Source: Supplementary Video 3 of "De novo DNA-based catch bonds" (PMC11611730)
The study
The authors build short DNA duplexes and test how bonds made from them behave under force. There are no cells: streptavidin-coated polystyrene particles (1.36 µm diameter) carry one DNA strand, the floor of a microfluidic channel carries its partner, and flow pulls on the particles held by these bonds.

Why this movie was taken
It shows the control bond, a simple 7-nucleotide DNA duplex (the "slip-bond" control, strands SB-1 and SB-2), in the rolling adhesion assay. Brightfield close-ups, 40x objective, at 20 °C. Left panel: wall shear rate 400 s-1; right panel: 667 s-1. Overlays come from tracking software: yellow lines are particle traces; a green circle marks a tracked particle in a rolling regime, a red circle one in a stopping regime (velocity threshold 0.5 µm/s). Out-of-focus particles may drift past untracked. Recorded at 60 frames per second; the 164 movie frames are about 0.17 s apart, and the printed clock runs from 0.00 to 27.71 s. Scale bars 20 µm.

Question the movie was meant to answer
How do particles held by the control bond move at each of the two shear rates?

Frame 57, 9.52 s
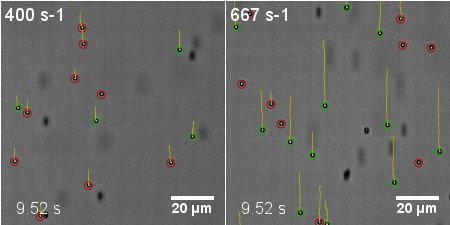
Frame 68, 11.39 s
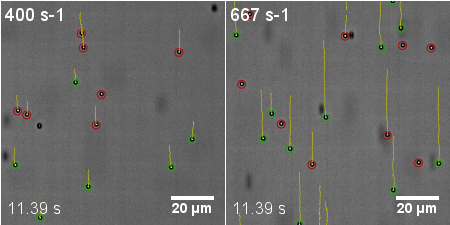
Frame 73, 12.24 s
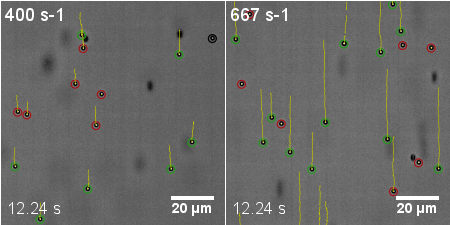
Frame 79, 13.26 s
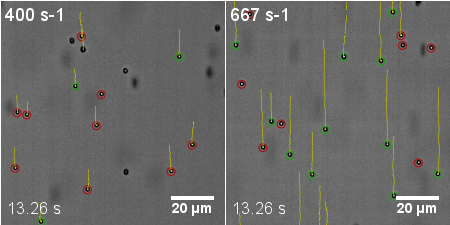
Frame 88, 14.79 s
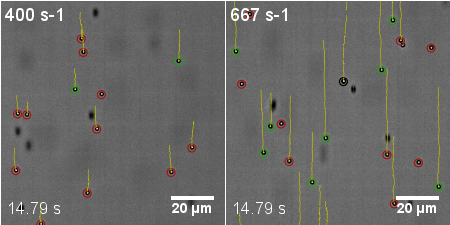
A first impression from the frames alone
One particle keeps about four times its neighbours' pace over ~100 µm, with pauses, micrometre slips and a ~15 µm near-escape. The frames show stepwise motion: pauses of a few tenths of a second, a ~3 µm slip, a ~15 µm jump between frames 88 and 89, and then recapture. Other rollers keep 2 to 3 µm/s on comparable floor, so the cause probably lies in the particle (inference: few accessible strands). It may be the closest this assay comes to resolving single or few-bond failures and rebinding after near-complete release of a 7-nt bond.

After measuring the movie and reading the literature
An odd-looking bead slips farther than its neighbours
At the higher flow one of the rolling DNA-held beads crosses the whole 100 µm view three to four times faster than the others, through longer slips, but it also looks optically different, so it may be a larger or higher-riding bead rather than one simply held by fewer DNA strands.

What cannot be tested comes first: this movie gives no bead diameter, height or strand count, no second bead in the same lane, and only one example. The claim is therefore about one bead, 1 of 15 tracked rollers.

These beads roll because short DNA duplexes break behind and form in front. At 667 s-1 most rollers go 2-3 µm/s. One enters at frame 56 and leaves at frame 120, covering 101 µm in 10.9 s: 9.3 µm/s, or 8.0 without its largest jump. The first reader's description holds: pauses of a few tenths of a second, slips of 3-5.5 µm, and 15.4 µm between frames 88 and 89, then renewed slow motion. No other roller exceeds 1.83 µm in one frame.

Its pauses are ordinary in number, and rarer after the jump. What differs is slip length. Step variance over mean is 0.7 µm against 0.11-0.23 in 14 of 14 other rollers, and pooling their frames to match its distance per step still gives no more than 0.46. So this is not neighbour motion run faster. The jump far exceeds a 35 nm linker; near-complete release and recapture is inferred. Single bonds are not resolved.

The first reader's cause, few strands, is not shown. The bead looks different: its trace-free dark ring is 705 against 531-582 in 13 other roller beads, and slightly wider. This holds in pauses, across the jump, and is not a focus tilt. Ring darkness cannot separate a larger from a higher-riding bead. Load alone is a poor explanation, as measured slip-bond velocity levels off near 4-4.5 µm/s even at 1200 s-1. Few strands, a raised bead, or both remain open, as does a narrow floor stripe. Frame 89 itself is not identified by optics; identity rests on the lane, the lack of a second bead and the match before and after.

The catch-bond movie has no such bead. The paper explains stop-roll motion by changing contact valency and images uneven DNA on beads and floor. Its plotted 666 s-1 velocities end near 6.5 µm/s, and its trace breaks at the jump; trimming of such beads from the statistics is possible but untested. Simulated slip traces show no such jump. Simulated selectin microspheres already show stop-and-go motion with skip distances and single-bond pauses (PMC2787012). What is left as new is one real DNA-held case, of uncertain cause. Raw 60 fps data with diameter and strand fluorescence per bead would decide.

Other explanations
(1) Streamwise stripe of sparse floor DNA: 0 other beads cross this lane, so untested; the paper's 50% floor image shows faint bands along the channel, but only at coarse scale; the stripe would need to be about 100 µm long and narrower than the 10-16 µm to neighbours; about 13%. (2) Different bead at frame 89 or 90: no second in-focus bead is left behind or arrives, and the unusual ring is present before and after (714 v 694). Frame 89 itself is not decided by optics: black circle, inner ring 562, against 603 +/- 53 for this bead, 526 +/- 46 for rollers, 572 and 578 for the two other black-circled detections; about 3%. (3) Stochastic tail of a normal bead: sustained over 11 s on both sides of the jump, 0 of 14 rollers close; about 3%. (4) Tracking or overlay artefact: measured from the bead's own pixels; the authors' trace is in fact broken there (37 px at the jump, 9 px at y 159); about 1%. (5) Non-specific sticking: filler-only beads run at about 5-20 µm/s already at 16 s-1 in the four plotted traces, without stops, against pauses at 667 s-1 here; low, below 1%.

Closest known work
Nearest opened: PMC11611730 (source): same assay, intermittency from valency fluctuation, particle-to-particle strand density as a cause of spread. PMC2787012 (opened, passages only): simulated selectin microspheres in shear with stop-and-go motion, pause times, skip distances between pauses, pauses usually held by one loaded bond, easier rebinding after first capture; protein bonds, 10 µm spheres. Left as new: one real DNA-held bead showing micrometre slips and a 15 µm jump with renewed hold, plus its optical difference. Not opened (abstract only): PMC11894259, microspheres under shear, integrin-fibronectin bond lifetimes; PMC9649742, fluid-loading force spectroscopy of DNA. Seven searches listed showed no report of release and recapture of a rolling DNA bead by title or abstract opening.

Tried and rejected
Against my reading or narrowing it: pause fraction and step CV are ordinary; pauses are rarer after the jump; frame-89 optics do not identify the bead; darker rings do not go with speed in general (Spearman 0.67, p 0.02, n 11 at 400 s-1; -0.45, p 0.11, n 14 at 667 s-1); measured velocity levels off with shear, against load alone. Rejected: motion blur and focus tilt as cause of the dark ring; a sped-up copy of neighbour motion (0 of 14); single-bond resolution (frames 0.17 s apart, steps of micrometres). First darkness measures included trace pixels and were replaced by a check. A check gave no output and was redone as checks. Not possible here: diameter, height, strand count, a second bead in the lane, raw 60 fps data.

